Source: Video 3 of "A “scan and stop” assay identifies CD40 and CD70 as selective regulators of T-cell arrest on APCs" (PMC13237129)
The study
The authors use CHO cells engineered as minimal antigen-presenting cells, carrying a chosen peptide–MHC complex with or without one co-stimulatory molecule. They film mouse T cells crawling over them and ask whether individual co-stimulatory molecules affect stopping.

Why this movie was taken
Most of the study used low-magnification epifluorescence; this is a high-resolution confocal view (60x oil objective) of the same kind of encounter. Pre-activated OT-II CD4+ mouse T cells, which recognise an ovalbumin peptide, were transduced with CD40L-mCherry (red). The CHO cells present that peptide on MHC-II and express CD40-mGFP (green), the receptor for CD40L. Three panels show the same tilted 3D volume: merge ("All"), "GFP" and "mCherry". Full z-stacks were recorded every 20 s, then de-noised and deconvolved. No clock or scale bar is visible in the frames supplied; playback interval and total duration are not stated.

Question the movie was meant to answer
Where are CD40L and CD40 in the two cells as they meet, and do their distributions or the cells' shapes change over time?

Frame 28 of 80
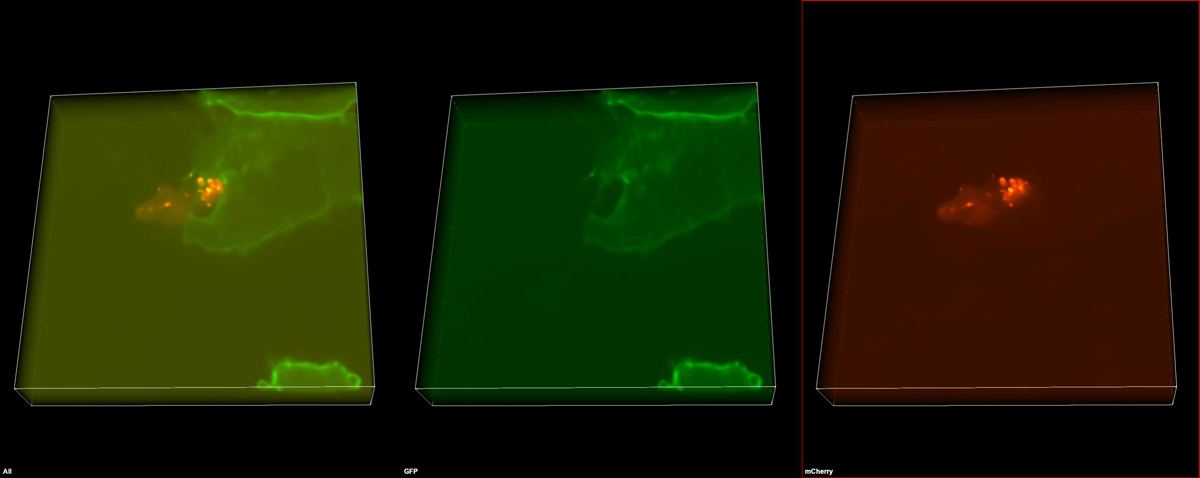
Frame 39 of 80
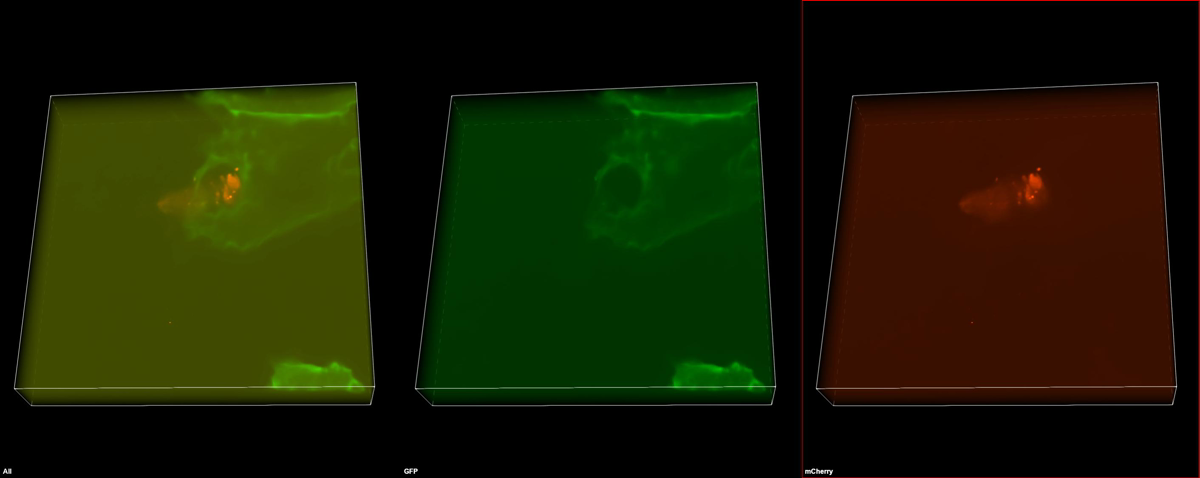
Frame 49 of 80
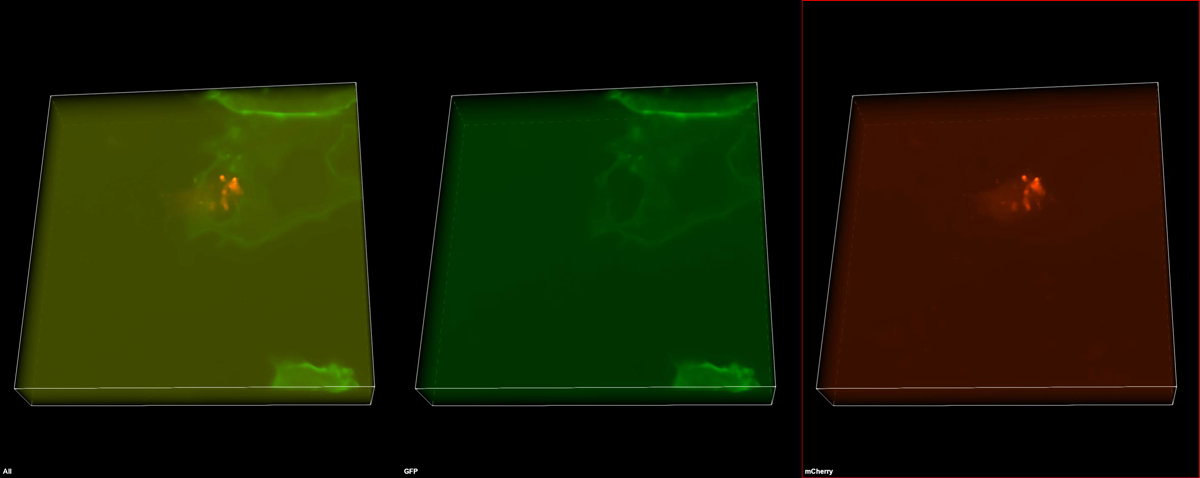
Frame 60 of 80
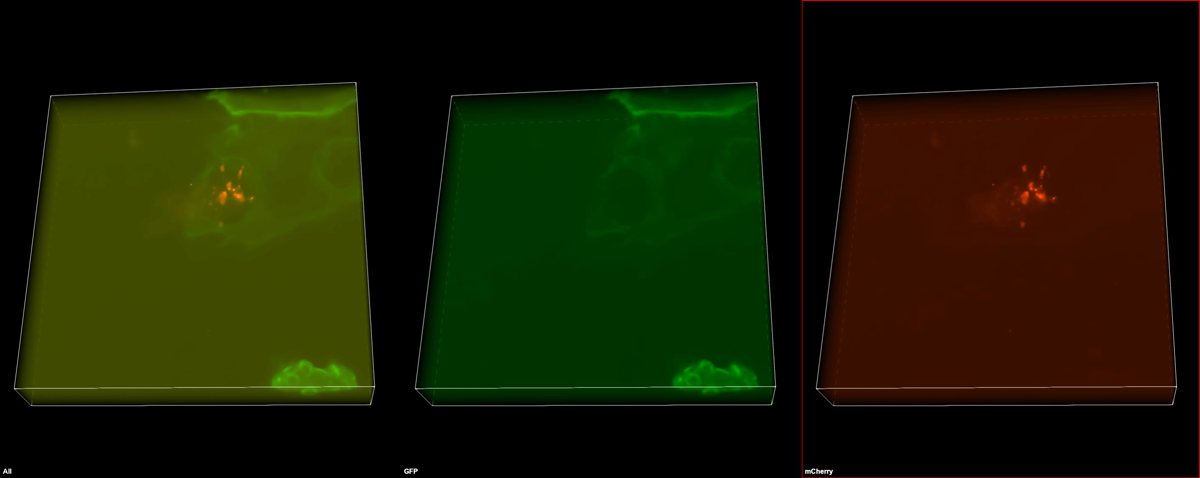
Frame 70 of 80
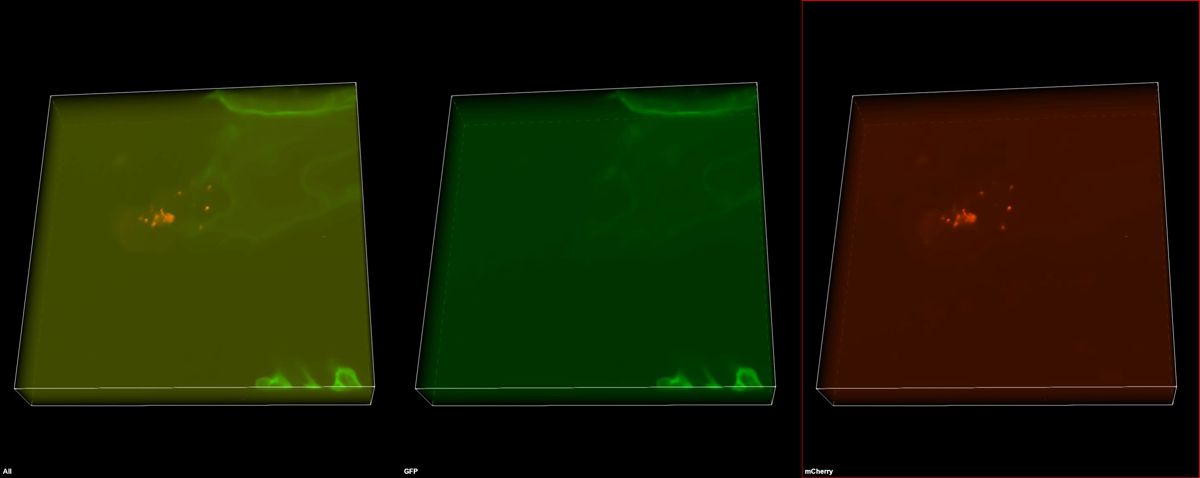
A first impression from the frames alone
The CHO cell opens a CD40-poor, CD40-rimmed pocket that tracks the T cell and closes behind it. Seen: the CD40 sheet opens beside the vesicles by frame 28 and becomes a nearly closed ring by frames 38-39. The ring shrinks while the vesicles pass its far rim (frames 41-47), reopens round by frames 58-61, then opens into a notch that narrows as the T cell leaves. Inference: the T cell probably pushes into or through the CHO lamella and the CHO membrane relaxes afterwards, a partial cup- or tunnel-like invasion rather than crawling over a passive surface. The size change with vesicle position argues against coincidence. Two alternatives remain: receptor excluded from an intact contact membrane, or an independently opening lamella.

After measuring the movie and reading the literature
T cell dents and is ringed by its partner
In the one cell pair filmed, a T cell's front sits in a hole in the edge of a flat antigen-presenting CHO cell, ringed by receptor-labelled membrane for about six minutes before the ring opens into a dent; the authors already report such deep denting, and their review file shows a similarly cupped T cell in a fixed sample.

What cannot be tested comes first. There are no XZ sections, no membrane dye, no actin label and no inhibitor, and the ring was followed in one cell pair (n=1). Which cell does the work, and whether the T cell lies over, under or through the CHO sheet, stays open.

What is seen is clear. When the T cell reaches the flat CHO cell, the CD40-labelled sheet gives way at the contact: a gap at frame 23, a closed outline by frame 30, a round rimmed hole by frames 38-39. mCherry fills 69-100% of it in 9 of 9 frames; in 7 of 9 shifted masks rarely match. The hole holds 8-23% of the sheet's signal in 19 of 19 volumes, below the half expected if one normally labelled membrane remained. That favours displaced membrane, within the limits of an 8-bit rendered movie.

Two parts of the first reader's account do not hold. The argument that size changes with T-cell position fails: the hole shrinks once as the vesicles pass the far rim and then regrows, but over 19 volumes area and distance are unrelated (rho 0.09, p=0.71), and area mostly grows with time. And the ring does not close behind the T cell. It opens toward it after frame 61 and leaves a dent at frames 74-79; the rim advances over part of the former hole, while bleaching makes late areas unreliable.

In Video 2, 3 of 3 naive T cells overlapping one CHO cell, with no CD40 stated, sit in displaced cytoplasm. So such footprints may not need CD40, though the label differs and no membrane ring can be seen. Video 1 had no lasting overlap to judge.

The paper reports the main point: deep pushing in more than half of conjugates, Fig 5 notches, and pushing forces in this movie's legend. The review file adds fixed, untransduced T cells, one cupped by CD40-edged membrane with a CHO arm on its far side. What is left is the time course of one ring. Cups, resealing and engulfment are known in endothelium and hepatocytes.

Best reading (about 75%): author-reported indentation of a soft margin, seen in projection. Active wrapping by the CHO cell is the main rival, and a second rim without mCherry warns that not every ring has a visible T cell. XZ sections of the original stacks are the cheapest next test.

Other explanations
(1) CD40 excluded from an intact contact membrane, about 7%: for, gap with bright rim; against, gap 8-23% of sheet signal, not about 50%, in 19 of 19 volumes, and cytoplasm is displaced too in Video 2 and reviewer-only Fig 2B. Display scaling is unknown, and full exclusion from both membranes would also look empty.
(2) CHO lamella actively wraps the T cell, about 13%, may coexist: for, curved bright arm and near-complete ring at frames 34-38, far-side arm in the fixed cell, area rising with time; against, no lasting enclosure; no actin label, so untested.
(3) Independent lamella opening, about 5%: for, no size link, and a second curved rim at the right edge from frame 39 with no mCherry (-1 level to frame 70), so 1 of 2 rims in this field has no visible T cell; an untransduced T cell or a neighbouring CHO edge is possible. Against, mCherry fills the contact gap.
(4) Artefact: repeated frames, bleaching and compression are real and spoil the end, but do not make the ring at frames 30-61.

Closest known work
Nearest, opened: PMC13237129 (source). Same: deep T-cell deformation of CHO cells, same movie. Left as new: only the time course of one ring.
PMC4657048 (review, opened in part): T cells indent endothelium, endothelial cups surround them, ventral lamellipodia reseal the barrier; differs in cell type, micron-scale protrusions, resealing after passage.
PMC7057271 (opened in part): hepatocytes engulf live CD4 T cells with lamellipodia, independent of antigen, internal for over 22 h; here enclosure is partial and brief.
PMC4753286 (review, opened in part): pushing and pulling at T cell-APC contacts, cup-like T-cell protrusion morphology on a force probe.
PMC5321563 and PMC8185649: search abstracts only (lymphocytes crawling within liver endothelium; WAVE complex and sealing of transcellular holes).

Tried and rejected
Ring size linked to T-cell position: tested over 19 volumes, not found; my earlier reliance on the frames 41-47 dip is narrowed to one event. A detectable case exists for this measure: it does resolve the dip at all three thresholds. Chance overlap: rejected in 7 of 9 frames, not in frames 41 and 44; shifted positions include cell-free areas, so the test is generous. Half-intensity test: disfavours one intact labelled membrane in 19 of 19 volumes, limited by 8-bit display and unknown scaling; a fixed sampling point gave +19 to +26 at frames 27-30 because the rim still lay there. Closure by late area: rejected, bleaching. Video 2 pixels under the nucleus: not used, the cyan overlay may mask magenta. Video 2's clock shows about 10 min, not the 90 min in its legend.

